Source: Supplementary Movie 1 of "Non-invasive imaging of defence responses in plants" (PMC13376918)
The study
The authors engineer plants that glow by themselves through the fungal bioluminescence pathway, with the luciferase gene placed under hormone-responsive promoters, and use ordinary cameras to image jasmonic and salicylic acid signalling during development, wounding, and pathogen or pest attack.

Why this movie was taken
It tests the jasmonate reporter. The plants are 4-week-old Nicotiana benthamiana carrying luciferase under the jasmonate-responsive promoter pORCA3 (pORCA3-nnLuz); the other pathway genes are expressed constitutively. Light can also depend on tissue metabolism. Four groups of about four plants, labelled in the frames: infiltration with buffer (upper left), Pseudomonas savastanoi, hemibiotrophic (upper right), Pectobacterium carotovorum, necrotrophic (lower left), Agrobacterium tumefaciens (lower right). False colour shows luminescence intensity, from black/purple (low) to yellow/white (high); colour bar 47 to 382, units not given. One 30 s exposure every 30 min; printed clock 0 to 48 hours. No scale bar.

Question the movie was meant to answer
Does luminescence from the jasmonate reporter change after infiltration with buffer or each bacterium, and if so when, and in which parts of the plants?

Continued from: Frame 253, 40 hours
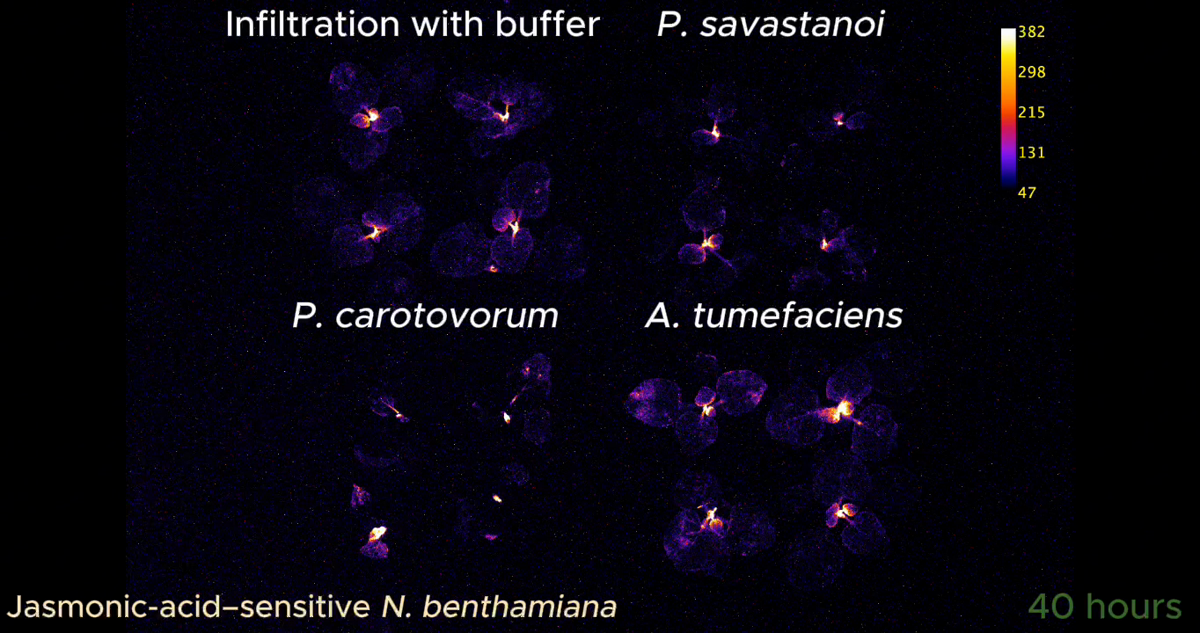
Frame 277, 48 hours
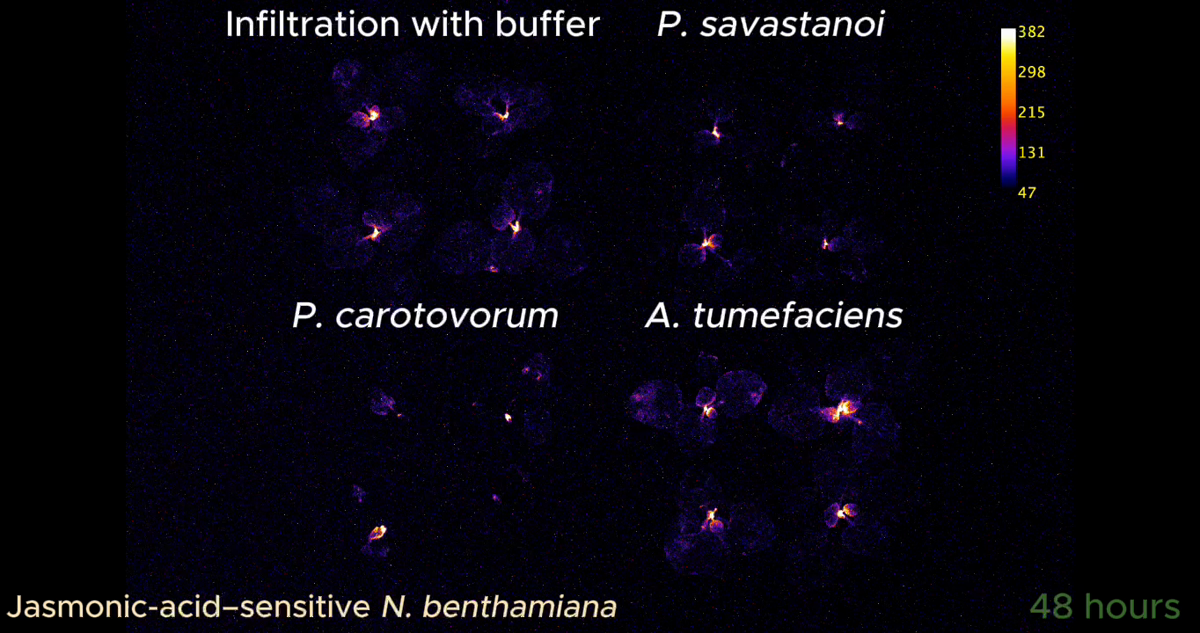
The *P. carotovorum* plants are losing their last responding tissue, so even crown cells with intense output are not protected. In the lower right plant, the crown remnant fades progressively from near the top of the scale to a faint spot. The upper right plant loses its remaining petiole strand but keeps a tiny intense crown, and the upper left plant's bright streak dims, leaving a faint blade remnant. The lower left crown persists but shrinks. Probably maceration and energy failure end light emission, whatever the jasmonate level.

*P. savastanoi* blades fall to near background and the intense spots at their shoot centres, though still lit, keep shrinking, most clearly in the two lower plants. Collapse of the blades and dark infiltration sites in constitutive-luciferase plants favour tissue loss; antagonism by salicylic acid may add to it but cannot be separated here.

Buffer and *A. tumefaciens* plants also lose more than a third of their light in these last hours, while their apices stay bright and the *A. tumefaciens* patches weaken in place. Constitutive-luciferase plants dim at the same stage, so falling substrate supply or metabolism is a likelier shared cause than waning jasmonate response alone. This decline may contribute to fading in infected plants, but cannot account for their tissue loss.

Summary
The plants make fungal luciferin from caffeic acid, and nnLuz under pORCA3 turns it into light, so output reflects jasmonate-responsive transcription but also substrate, oxygen and NADPH. At 0 hours, apices and young tissue were brightest in every group. Local foci then appeared in infiltrated plants, buffer included, within about an hour and strengthened by 7.5 hours, probably a wound response with bacterial contributions. Infiltrated sites also glow in the study's constitutive-luciferase plants, so part of it is probably metabolic.

*P. carotovorum* plants then diverged. By 12.5 hours some foci had dark centres, probably macerated tissue, ringed by bright cells, while veins and other leaves brightened. Light peaked while the clock read 17.5 hours, when whole blades approached the top of the scale. Leaves then shrank or lost posture (22.5–30 hours), petioles and crowns failed (32.5–40 hours), and only small remnants glowed at 48 hours.

*P. savastanoi* foci peaked near 7.5 hours, then faded; blades folded and neared background by 48 hours, and shoot centres shrank but stayed lit. Buffer and *A. tumefaciens* plants kept their architecture, brightened modestly until about 15 hours and then dimmed substantially.

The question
Luminescence changes after every treatment, but the movie answers the question only partly. *P. carotovorum* gives the clear result: strong lesion-edge, vein and whole-leaf light from 12.5 to 22.5 hours, then loss at 35 and 48 hours. The group's light rose about threefold between 2.5 and 17.5 hours, whereas total light did not increase in constitutive plants with the same infection, so more than substrate supply is probably involved. *P. savastanoi* gives early, compact foci, then blade dimming, relatively stronger than in buffer by 35 hours. Buffer produces modest local spots by 7.5 hours; *A. tumefaciens* produces modest, longer-lasting patches not clearly separable from buffer. About four variable plants per group, overlapping leaves, clipped brightness and separately imaged controls limit ranking. Light cannot separate jasmonate signalling from metabolism, so late darkness does not show that jasmonate fell; constitutive plants dim late as well.

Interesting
First, *P. carotovorum* plants recruit leaves selectively and abruptly: some brighten along veins and then across the blade, often within an hour, while neighbours stay dim (12.5–17.5 hours). This could mean signals follow vascular connections. I am confident of the pattern, moderately of the cause, because constitutive plants show a smaller rise in some leaves. Dye tracing, bacterial counts in recruited leaves, and grafts with JA-synthesis or COI1-deficient plants would separate plant signals from bacterial spread.

Second, light and structure fail in different orders: one leaf fades before collapsing, another loses posture while intensely bright, and some petioles darken before their blades (25–35 hours). Rot may cut water supply and metabolism separately. Confidence is moderate; a constitutive reporter of another colour in the same leaf, with turgor and viability measurements, would test it.

Third, *P. savastanoi* foci fade early and shoot centres weaken late. Infiltrated discs in constitutive plants go dark near 7.5 hours, so local cell death or metabolic failure is the likeliest start. The study's pWRKY70 reporter lights up at these sites by 5 hours, so salicylic acid antagonism could add to it. Confidence is moderate for tissue failure and low for antagonism. Test with NahG plants, a type III secretion mutant and viability staining.

